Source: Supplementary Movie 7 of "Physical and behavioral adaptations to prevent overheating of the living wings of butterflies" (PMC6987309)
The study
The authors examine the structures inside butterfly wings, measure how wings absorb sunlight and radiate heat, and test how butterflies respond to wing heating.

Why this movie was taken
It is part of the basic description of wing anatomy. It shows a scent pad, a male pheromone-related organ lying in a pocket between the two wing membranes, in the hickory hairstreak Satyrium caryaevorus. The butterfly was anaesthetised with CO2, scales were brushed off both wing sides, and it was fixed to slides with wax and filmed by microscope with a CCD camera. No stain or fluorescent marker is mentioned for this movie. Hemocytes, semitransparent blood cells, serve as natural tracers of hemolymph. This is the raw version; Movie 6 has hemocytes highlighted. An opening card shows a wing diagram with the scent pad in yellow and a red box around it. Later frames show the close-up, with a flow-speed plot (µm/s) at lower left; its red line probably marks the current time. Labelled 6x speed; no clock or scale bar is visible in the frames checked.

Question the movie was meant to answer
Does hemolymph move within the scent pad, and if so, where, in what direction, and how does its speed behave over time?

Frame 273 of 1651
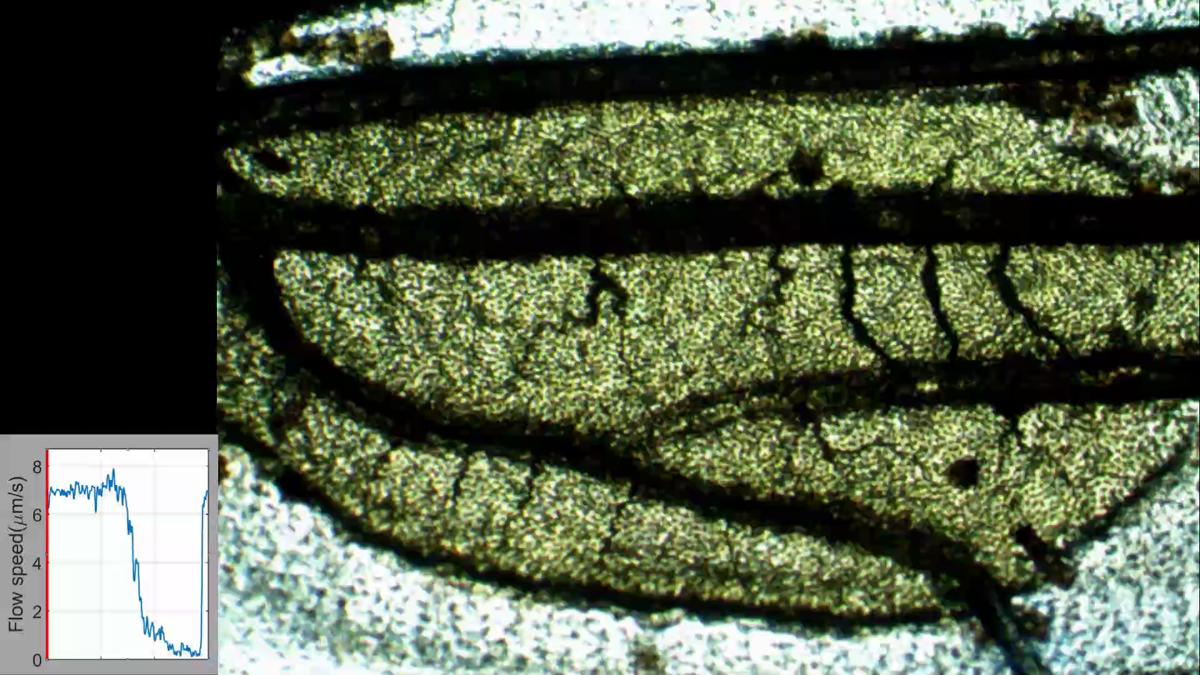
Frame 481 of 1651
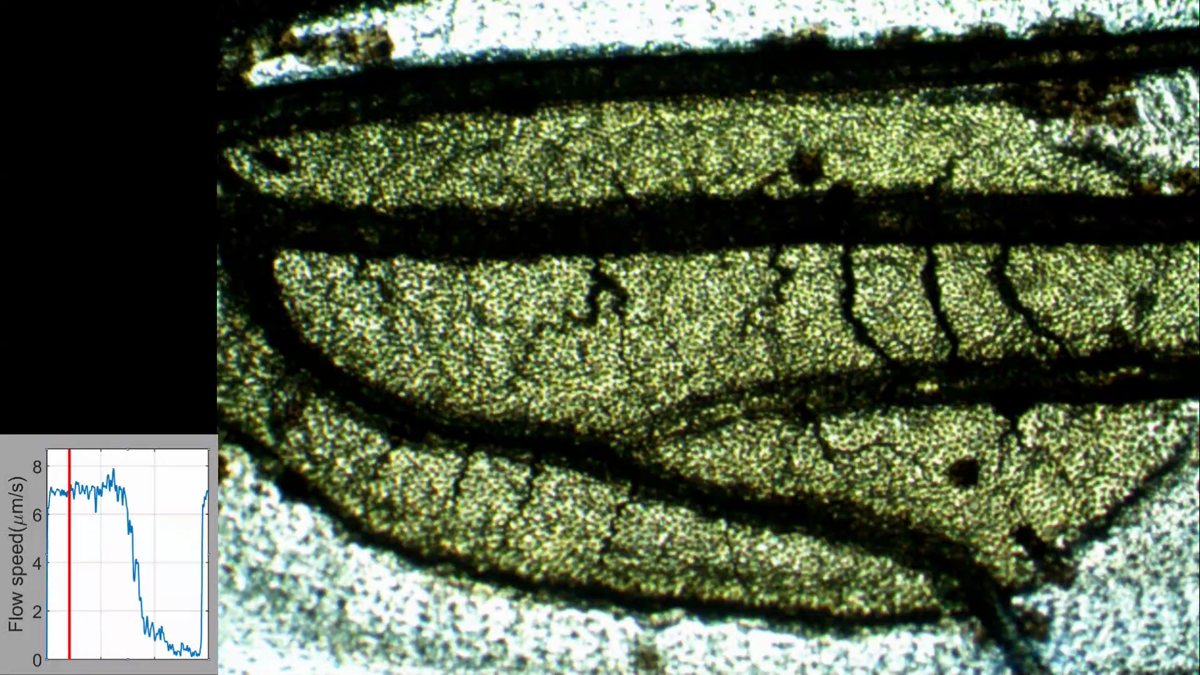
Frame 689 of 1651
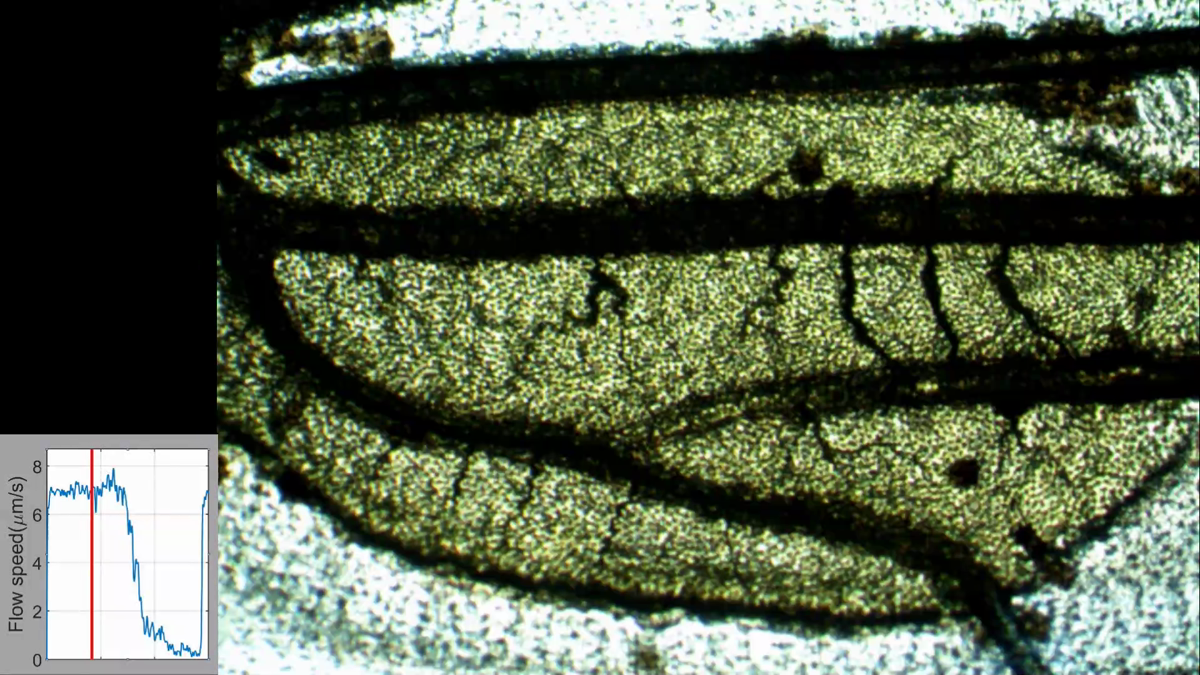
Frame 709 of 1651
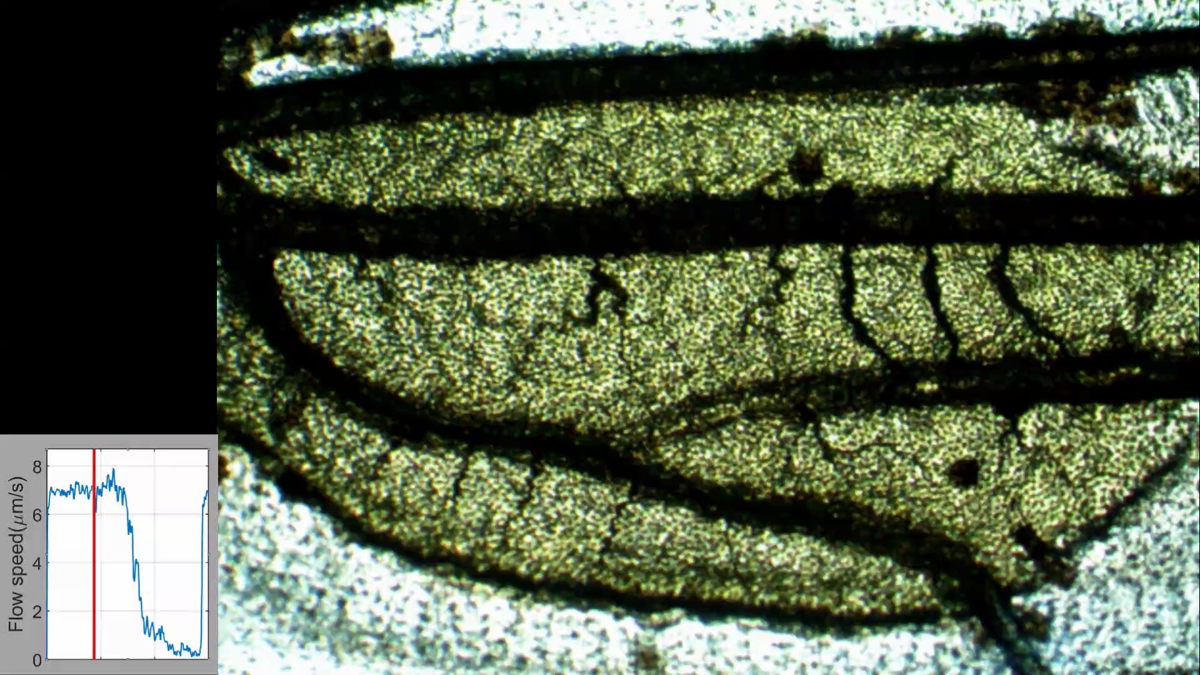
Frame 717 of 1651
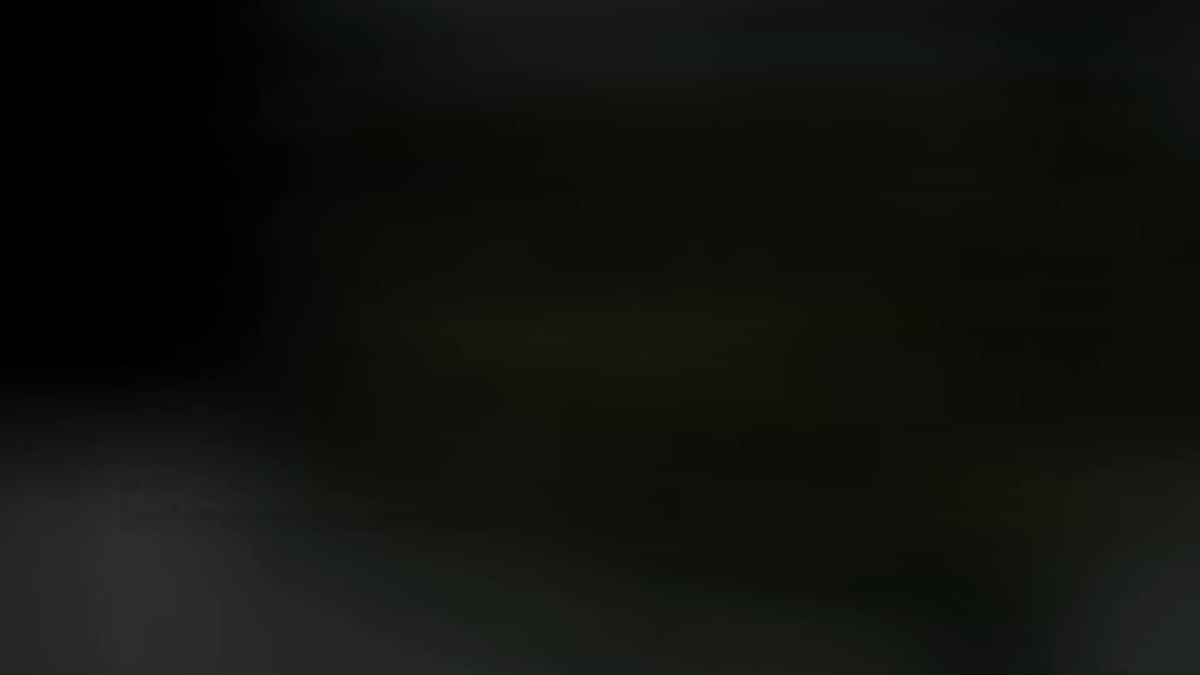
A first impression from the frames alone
A brief dip in flow seems to recur about 18–21 s into every bout. The trace in each bout has a short sag roughly 18–21 s after flow begins: to about 6.1 in the first clip, about 5.9 in the next bout, then about 6.4 in each of the last two, each from a plateau near 7 µm/s. Time is estimated from a plot window of about 61 s, itself derived from marker motion at 25 frames per second. The first bout's onset is assumed to lie at the trace's left edge. The notes treated the first dip as an isolated event, but similar timing in four bouts argues against pure chance. The delay is close to the roughly 20 s the notes give for a hemocyte to cross the pad. One guess is that cells that settled during the pause, or the first fresh cells, reach the outlet together and briefly load it. A scheduled change in pump rhythm would also fit.

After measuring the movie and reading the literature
Blood-flow dips are real but not timed
Short sags in blood-flow speed through a butterfly's scent organ are visible in the authors' plotted trace, but they do not come at a fixed time after flow starts: in the paper's longer recording only 2 of 9 bouts have their deepest sag in the proposed 18-21 second window.

Three tests limit this report: the authors' raw speed data and tracking method were unavailable, the wing heart is out of view, and no second animal has a speed trace. The cause of the sags is therefore untested.

Hemolymph crosses the hickory hairstreak's scent pad in bouts of about half a minute separated by near-stops. The first reader saw each plateau sag briefly and thought the sag came 18-21 s after onset.

The sags exist on the plotted curve, which I rebuilt from the scrolling inset: five bouts, the last partial. Two have a sharp dip near 18 s and one at 15.7 s; the third bout has no distinct event; the fourth has a broad sag at 21.5 s and a deeper dip at 30.3 s. The wing does not twitch. Aligned on onset, the bouts share no common dip (p = 0.78 and 0.35). In the reader's favour, deepest points cluster if the window stops at 25 or 28 s (p = 0.02 and 0.01), but extending it to 31 s removes this.

The decisive test is Fig. 2e, which plots nine bouts whose intervals and lengths differ from the movie's. Only 2 of 9 have their deepest sag at 17.5-21.5 s; others fall from 3 to 40 s (read by eye). The reader's own refutation criterion, dips spread through a longer record, is met.

I also tested whether sags favour the later half of a bout. It looked so when I ignored the first 8 s, but with early minima restored it is 6 of 9 bouts, p = 0.28 by mean position and 0.25 by count. I withdraw it.

The reader's mechanism, cells crowding the outlet, predicts more cells there. Movie 6, which marks moving cells in the same footage, shows fewer: after 8 of 8 listed sags the pad count is below its mean (one only marginally), and at the outlet after 6 of 8 (correlations). This is seen in three bouts of one recording. Whether a thin cell stream disturbs the average or real slowing leaves fewer cells moving is unknown. My displacement estimate follows end-of-bout decays but does not track plateau speed, and it is too noisy for a one-second sag.

The passages read discuss the minute-scale switching and not the sags; Supplementary Fig. 5 maps direction only. Irregular flow and sticking cells are known in grasshopper wings (PMC10036482).

One oddity: by the figure's scale bar cells move roughly 50-75 um/s, against 7 plotted, so I treat the plotted speed as a relative index.

Verdict: real wiggles, no fixed clock.

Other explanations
1. Settled or first fresh cells reach the outlet together and load it (reader's guess), about 4%. For: movie clustering to 28 s. Against: outlet count falls rather than rises after 6 of 8 sags, and Fig. 2e gives 2 of 9. The two exceptions are z +0.68 at 68.4 s and +0.05 at 140.4 s.

2. Scheduled change of pump rhythm at a fixed delay, about 4%. Against: alignment p = 0.78 and 0.35; Fig. 2e. Pump not visible, so not tested directly.

3. Whole-wing twitch, about 2%. Against: jitter at most 0.04 px.

4. Tracking artefact with no change of flow; overlaps the thin-stream version. For: an independent displacement estimate follows the decays at bout end (33 px/s down to 10) yet shows no drop at bout 2's dip (34-37) or bout 4's 202 s sag (35-40). Against: it is lower at bout 3's weak sag (26-31) and bout 4's later dip (28-32). Its 11% noise cannot exclude a 1-2 s sag of 10-15%, and it does not correlate with the plotted speed within plateaus (best mean r about 0.1).

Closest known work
PMC6987309 (source; opened): same organ and on/off rhythm, sags plotted in Fig. 2e; no timing claim.

PMC10036482 (opened by passages), the nearest other paper: grasshopper wing flow is pulsatile, aperiodic or 'leaky' through membrane sinuses; hemocytes get stuck on tissues; it cites the lycaenid scent pad as a possible porous resistance. Same: irregular speed of tracked particles. Differs: another insect, no minute-scale bouts or within-bout dip in the passages read.

PMC8444497 (listing only): tidal flow in Lepidoptera wing veins. PMC4094452 (listing only): cricket auxiliary hearts.

Left as new: nothing established.

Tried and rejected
Sags favouring the second half of bouts: withdrawn. I first found p = 0.002-0.019 after ignoring the first 8 s of Fig. 2e; with early minima restored (deepest in bouts 1, 3 and 5) the mean position is 0.55, p = 0.28, 6 of 9.

Raw motion energy: dominated by codec keyframes. Median-stitched trace: flattened bout 4's 30 s dip; replaced.

Side observation, unresolved: with Fig. 2d's scale bar the movie pixel is about 2.29 um (hand landmarks), so marked cells move 22-33 px/s, or 50-75 um/s, against about 7 plotted. The plotted average may include much that is not moving, or the axis is scaled differently.

